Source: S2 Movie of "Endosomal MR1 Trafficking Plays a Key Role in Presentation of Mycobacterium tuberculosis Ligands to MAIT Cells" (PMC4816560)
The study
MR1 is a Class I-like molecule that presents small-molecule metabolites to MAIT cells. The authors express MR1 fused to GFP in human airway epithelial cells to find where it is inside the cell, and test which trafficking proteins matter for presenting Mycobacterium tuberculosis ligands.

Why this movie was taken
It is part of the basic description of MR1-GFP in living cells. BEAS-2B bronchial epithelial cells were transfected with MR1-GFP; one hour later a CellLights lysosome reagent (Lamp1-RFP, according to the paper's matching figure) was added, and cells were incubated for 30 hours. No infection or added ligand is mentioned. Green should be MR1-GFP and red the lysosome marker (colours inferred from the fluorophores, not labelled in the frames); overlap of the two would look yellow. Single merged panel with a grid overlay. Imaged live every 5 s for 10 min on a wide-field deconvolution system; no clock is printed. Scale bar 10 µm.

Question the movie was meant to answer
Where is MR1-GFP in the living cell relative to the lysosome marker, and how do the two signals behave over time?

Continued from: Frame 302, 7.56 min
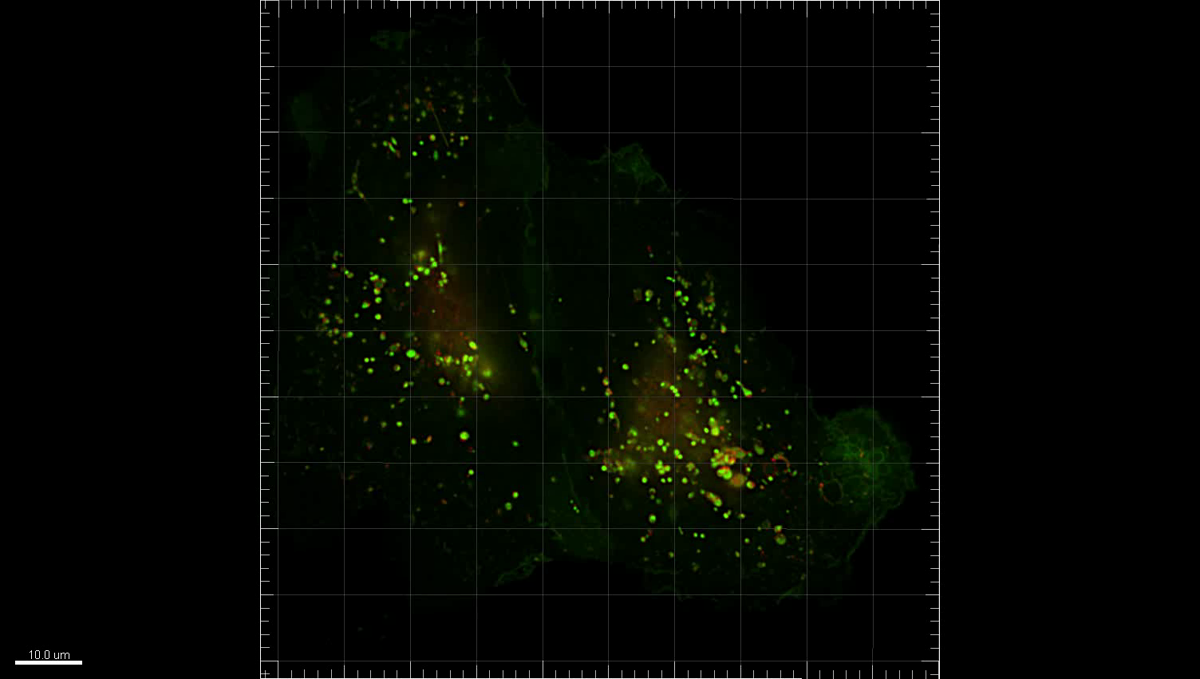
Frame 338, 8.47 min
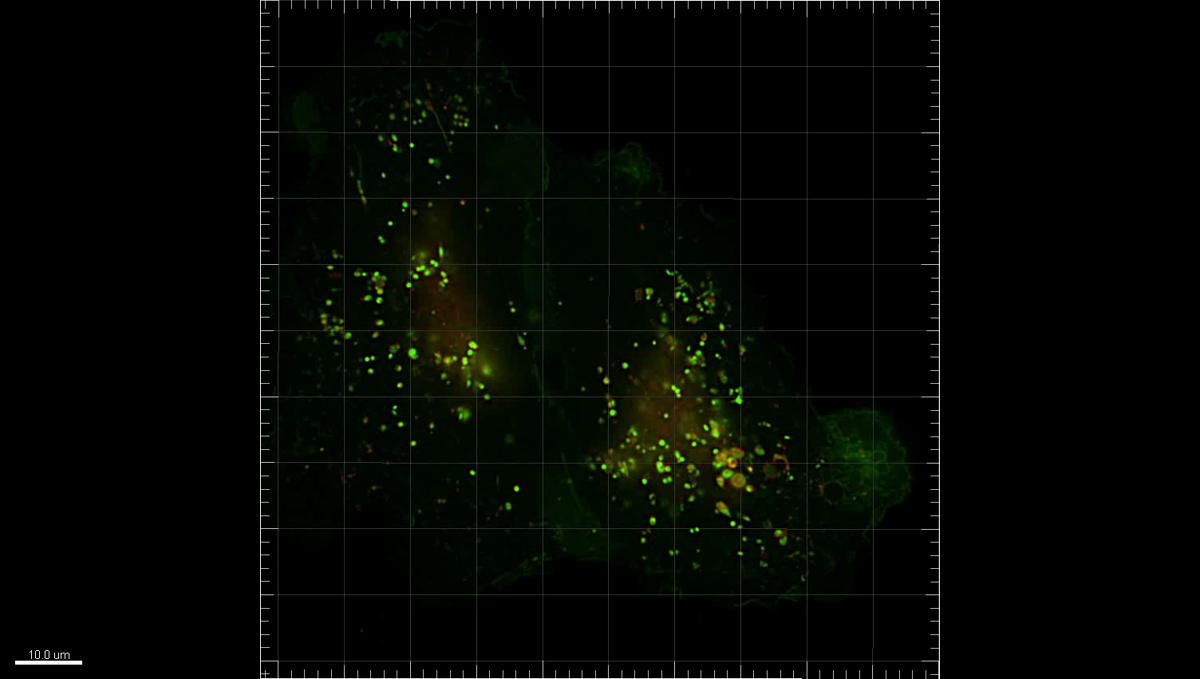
The endolysosomes stay mostly docked, while a few reshape in short bursts. In the left-hand cell, the long dual-positive tubule's forked outer part resolves into a single line: a short file of swellings with a thin thread reaching outward, about 11 µm in all. The beads stay joined, which favours a tubule drawn thin under tension over completed fission. The rod drawn back to the central cluster stays there.

Below that cluster, an MR1-bright vesicle leaves its site between 7.86 and 8.02 min, and blurred MR1 signal strengthens about 2 µm nearer the cluster. It probably moved inward beside another compartment; fusion cannot be resolved. A second vesicle nearby blurs in place by 8.17 min, so it more likely shifted in depth than reached the surface.

In the other cell, a tapered MR1-bright compartment abruptly becomes curved or clustered by 8.02 min, possibly folding as tension drops. The Lamp1-rich ring beside the large vesicles fades as its interior fills with faint MR1 and Lamp1. The focal plane has probably moved from the middle of a rounded compartment to its cap, though arriving membrane could look similar. The vacuole near the protrusion keeps its dark lumen. Surface MR1 shows no clear gain.

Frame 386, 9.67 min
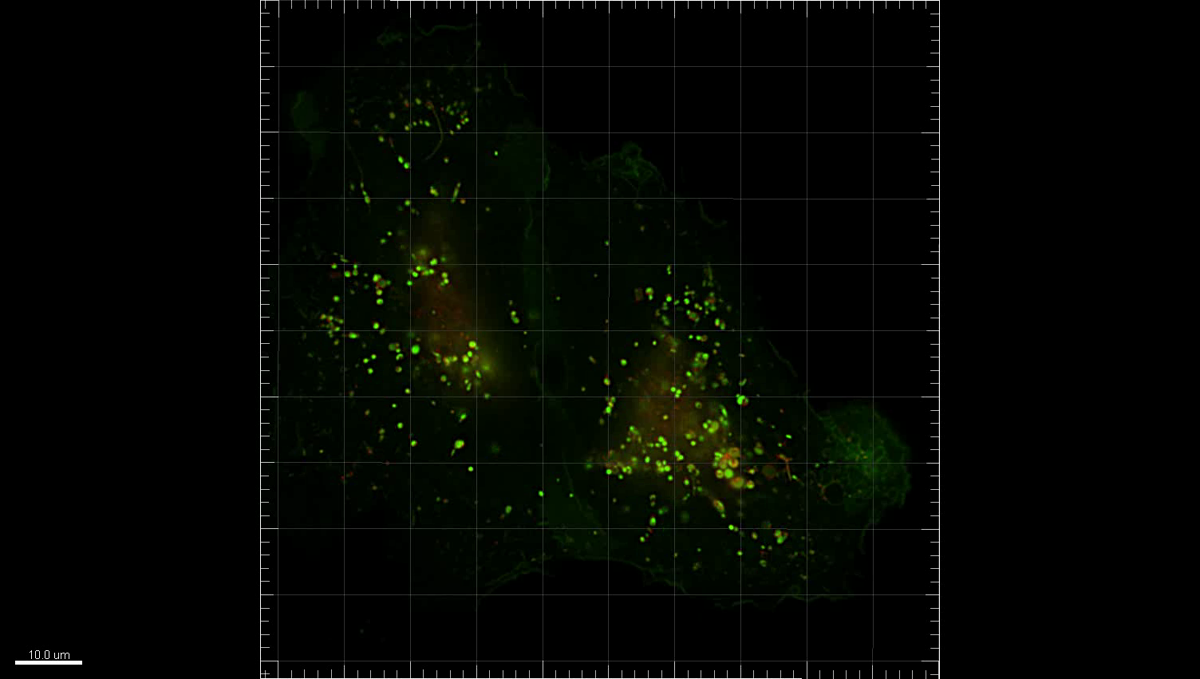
The endolysosomes still travel in both directions, so the rod's earlier inward pull was reversible. In the left-hand cell, the rod docked at the central cluster re-extends by 8.67 min, separates from it by 9.07, pauses, then advances again by 9.67. It ends as a short dual-positive spindle about 9 µm farther out, which fits kinesin gaining over dynein in bursts. The long beaded tubule keeps its swellings and thread in place. A second tubule, in the upper vesicle group, lengthens to about 10 µm and bends into an arc. Its base is Lamp1-rich while most of its shaft carries relatively more MR1, so the two proteins are not evenly spread along one membrane.

Below the cluster, an MR1-bright compartment moves about 4 µm outward and by 9.07 has a short tail, mostly lost by 9.67. If this is the blurred compartment I linked to inward movement, it was not settling there.

In the other cell, the arched Lamp1-rich tubule partly unbends into a kinked line with an MR1-bright end. The vacuole near the protrusion persists.

Most MR1 stays in mixed vesicles with no clear surface gain: individual carriers move while the overall pool holds steady.

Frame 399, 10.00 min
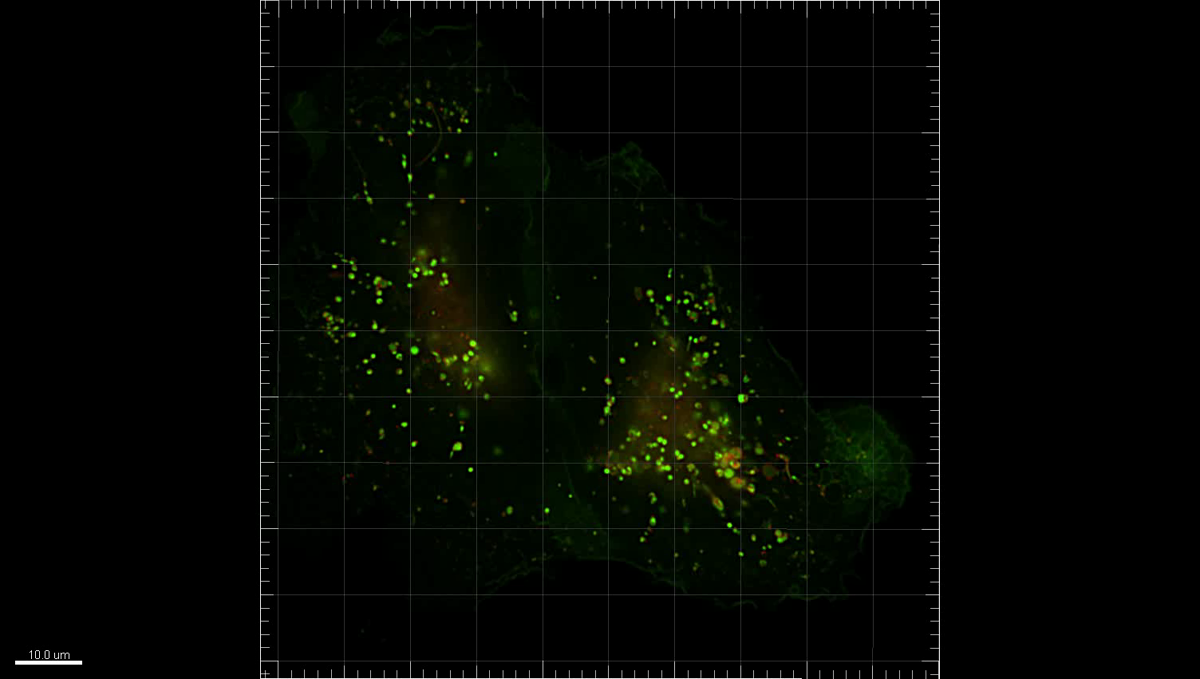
The endolysosomes end the movie still exchanging positions around a mostly docked majority. In the left-hand cell, the dual-positive spindle holds until 9.72 min and is gone from its site by 9.95; a blurred MR1 signal now lies about 6 µm farther outward. If they are the same, the spindle continued its run while shifting in depth. The upper group's tubule stays in its arc, now about 11 µm long, and the beaded tubule remains nearby with its thread, so these are two separate tubules. Below the cluster, the MR1-bright compartment shows a clearer tail, probably drawn out by motors.

In the other cell, the rim of the vacuole beside the protrusion dims by 9.95 min, leaving its Lamp1-rich patch most obvious, but the dark lumen keeps its place and size. A small focus shift and accumulated bleaching explain this better than collapse. An MR1-rich spindle beside the central cluster also disappears within that gap.

Across ten minutes, MR1 remains mainly in Lamp1-positive, compositionally mixed compartments, with no clear surface gain. This places MR1 in endolysosomal membranes, but cannot show where ligand loads.

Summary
MR1 samples small metabolites for display to MAIT cells. In these bronchial cells, with no infection or ligand mentioned, bright MR1-GFP sits mainly in vesicles, densest centrally, most also carrying Lamp1-RFP in varying proportions. Fainter MR1 marks cell borders and ruffles.

Most vesicles stay docked while a minority moves in bursts. In the left-hand cell, a dual-positive tubule, already about 7 µm long at the start, straightens, slides outward by 1.38 min, then bends and swings repeatedly. From about 7 min it is a beaded line, about 11 µm long by 8.42. A second tubule in the upper vesicle group, Lamp1-rich at its base, lengthens from about 5 to 11 µm and ends as an arc. A rod is carried to the central cluster by 7.56 min and leaves again from 8.67 to 9.67. Microtubule motors probably drive these reversals; in other cells ARL8 can couple lysosomes to both kinesin and dynein (PMC9452499).

In the other cell, a vacuole about 3.5 µm wide persists beside the ruffled protrusion throughout. Through 10.00 min the vesicular pool persists, with no clear surface gain and no resolved fusion or fission.

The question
Largely answered for location. About 82-90% of detected MR1 spots have a Lamp1 peak within 0.4 µm, though GFP signal showing in the red image may inflate this. It agrees with earlier work placing much overexpressed MR1 in Rab7- and Lamp1-positive compartments of this cell line (PMC7699632). Overlap is incomplete: Lamp1-rich, MR1-poor structures and a few nearly pure MR1 vesicles persist.

Several mixed vesicles and tubules move with both proteins. One vesicle seemed to gain and lose a Lamp1 spot, but its signals separated only while it moved and coincided at rest, so sequential exposure explains the split better than brief contacts.

Overall Lamp1 signal falls about 30% and MR1 about 23%, steadily; bleaching is likelier than MR1 leaving lysosomes. The file shows 41 distinct images, about 15 s apart on this clock; if they were really 5 s apart, speeds would be threefold higher. Haze, overexpression and only two main cells also limit the answer. Lamp1 marks late endosomes too, and the movie cannot locate ligand loading.

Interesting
1. MR1 and Lamp1 are graded along single tubules. The upper-group tubule has a Lamp1-rich base and a shaft with relatively more MR1 (1.38-10.00 min), and the arched tubule beside the large vesicles keeps an MR1-bright tip from about 3 min. This may be MR1 being sorted away from lysosomes for recycling; some lysosomal tubules in other cells lack Lamp1 altogether (PMC11188082). I am confident of the gradient, not of its function. Test: simultaneous two-channel imaging, perturb kinesin-1 or Arl8, and follow photoactivated MR1 to the surface.

2. A Lamp1-rich, MR1-poor ring beside the large vesicles, present from the start, fades after about 8 min as its interior fills with faint signal. That is probably one rounded compartment seen first at its middle and then at its cap. MR1 may be excluded from, or degraded in, some lysosomal membranes. I am moderately sure of the composition. Test: fast volumetric imaging, plus pH and cathepsin probes.

3. The vacuole beside the protrusion has a dark lumen, an MR1 rim and a Lamp1-rich patch, and MR1 marks the meshwork of the ruffles next to it. Macropinosomes can acquire Lamp1 as they mature (PMC4973667), so it could carry surface MR1 inward, but no uptake was seen and this is speculative. Test: compare with a general membrane marker, add fluorescent dextran and surface-label MR1, then inhibit macropinocytosis.

